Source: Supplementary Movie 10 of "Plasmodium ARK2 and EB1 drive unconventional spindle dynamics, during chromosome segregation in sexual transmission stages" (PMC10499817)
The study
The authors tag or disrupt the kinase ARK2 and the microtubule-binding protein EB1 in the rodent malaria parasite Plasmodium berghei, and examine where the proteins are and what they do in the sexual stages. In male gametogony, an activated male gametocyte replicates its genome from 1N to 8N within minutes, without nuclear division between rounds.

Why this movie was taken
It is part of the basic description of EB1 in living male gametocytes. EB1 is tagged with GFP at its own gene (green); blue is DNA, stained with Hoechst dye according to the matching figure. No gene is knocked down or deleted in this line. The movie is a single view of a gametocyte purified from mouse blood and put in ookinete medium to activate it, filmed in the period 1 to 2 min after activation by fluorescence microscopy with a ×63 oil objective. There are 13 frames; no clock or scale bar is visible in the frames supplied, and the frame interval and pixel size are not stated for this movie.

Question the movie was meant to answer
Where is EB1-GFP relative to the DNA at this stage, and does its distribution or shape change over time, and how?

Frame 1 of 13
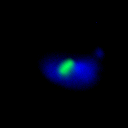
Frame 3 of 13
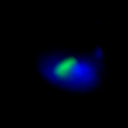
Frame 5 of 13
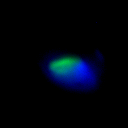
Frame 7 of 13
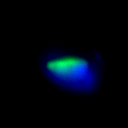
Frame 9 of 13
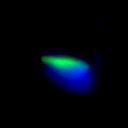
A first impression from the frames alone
EB1 rod lengthens about threefold in nearly even steps, without visibly levelling off or splitting. Seen: one compact EB1 rod becomes a continuous bar roughly three times as long. The gain per frame looks similar in absolute terms early and late, although estimates from single blurred frames are rough. Geometry: a rigid rod tilting steadily into the focal plane should stop gaining projected length as it becomes flat, and a threefold change would need it to start standing very steeply. Continued gain up to frame 13, and a fairly well-defined rod outline in frame 1, make tilt alone a poor explanation. Inference: an early spindle is being extended by microtubule growth, antiparallel sliding or both, at a rate that does not obviously depend on its length. This is the main answer to the movie's question, while the near-linear course is an extra clue to mechanism.

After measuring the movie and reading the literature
Malaria parasite spindle lengthens steadily before splitting
In one living malaria male gametocyte the first spindle, marked by EB1, grew to about three times its visible length at a nearly steady pace; the authors already report the growth, other cells do not all keep a steady pace, and the lack of a stop reflects where this clip ends.

What cannot be tested comes first: there is no z-stack, reliable clock, tubulin or pole marker, or inhibitor in this cell, so three-dimensional length and mechanism are untested. 

An activated male gametocyte builds its first spindle inside an intact nucleus within minutes. Here, in one cell, EB1-GFP starts as a short rod beside the DNA and becomes a bar along one face. 

The observation holds. Length rises from 19 to 60 px in 13 frames, 3.39 +/- 0.11 px per frame, R2 0.989, and a line beats an exponential. Single steps are uneven, 0 to 6 px; focus explains part, and corrected early and late slopes are 3.30 and 3.41. A stop in the last two frames would have been missed.

The rest of the title is narrower than it sounds. Of three other movies showing a first-round bar grow, none keeps a constant rate to its end: Movie 1 leans to acceleration and splits, Movies 4 and 11 reach about 70-73 px and hold. Movie 10 ends at 60 px, so its lack of a plateau is where the clip stops. Nor is there one universal end length: a later-round bar in Movie 12 reaches 87.6 px.

The first reader's argument against tilt fails as stated. A long rod tilting steadily and still inclined at the end fits the raw lengths nearly as well as a line. A better test supports growth: in frame 12 the ends are narrower than the middle, where such a tilted rod should be blurred wide at one end or both; and frame 1 at half maximum has aspect 1.68, near a flat short rod (1.53) and unlike a steep one (at most 1.21). Against this, lower contours separate the models less well, frames 11 and 13 have one broad end, and the bar turns 64 degrees in the plane, so some rotation may contribute.

Real spindle elongation is therefore very likely, and it is what the authors state in caption, text and Fig S8C. EB1 overlaps tubulin and lies between basal bodies in other cells. The nearest papers describe the same focus-to-bridge step with EB1, NDC80 and kinesin-5; fixed spindle lengths are also published. I found no live length curve. By the printed time labels the speed is about 3.4 um/min, but the legend would double it.

What is left is a modest measurement from one cell. A straight curve fits polymer growth or sliding alike and says nothing of mechanism.

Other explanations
1. Rigid rod tilting flat, no growth: about 3%. Linearity alone does NOT exclude it: a 73-px rod tilting steadily and still inclined at the end fits the raw lengths nearly as well as a line (rss 23.6-27.2 versus 23.6; focus-corrected 17.5-23.8 versus 10.7). The width-along-rod and frame-1 shape tests do count against it.
2. Growth plus some rotation in depth: about 50% that it contributes. In-plane turning is measured; end sharpness and width vary. It could alter the apparent rate and the straightness of the curve.
3. Display, threshold or focus artefact making all the growth: about 2%. Four end definitions agree; focus explains scatter, not trend.
4. EB1 spreading along an already full-length spindle: about 5%. Not testable in this line. Fixed tubulin is itself a dot at 1 min and elongated at 2 min in P. yoelii, which speaks against it.
5. Exponential (length-dependent) growth: disfavoured in this cell (AICc 31.3 versus 16.4), but Movie 1 leans toward acceleration, so no general rule.

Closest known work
Nearest: PMC10499817 (source, opened): same cell and extension, described, not measured. PMC10199041 (opened): P. yoelii EB1 focus at 1 min, elongated across nucleus at 2 min, split at 3 min; tubulin dot elongates too; no rate seen in passages read. PMC7340582 (opened): live P. berghei NDC80-GFP, focus extends to a bridge and splits; no rate seen. PMC7591757 (opened): same for kinesin-5; deletion had little effect except in sporozoites (abstract). PMC12486103 and PMC13439184 (opened): spindle lengths in fixed cells, not live rates. PMC6391065 (opened): measured fission yeast elongation velocities. PMC12092005 (opened): SUN1/ALLAN live movies, no rate seen. Left as new: only a length-time curve for one cell.

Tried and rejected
Common end length for all spindles: rejected, Movie 12 upper bar is 87.6 px. Linearity as proof against tilt: rejected. Constant rate as a general rule: not supported by Movies 1, 4, 11. First coarse tilt simulation was ambiguous at low contours, so it was redone with matched width. Movie 11 as the same cell continued: correlation 0.96 green, 0.89 blue, but similar smooth bars correlate anyway; undecided. EB1 recruitment from total/peak green, 164 to 586: unreadable because of apparent per-frame rescaling, focus and haze. Speeds across movies in um/s: clocks unreliable. Gradient ends fail in Movie 1 frame 15 after splitting.

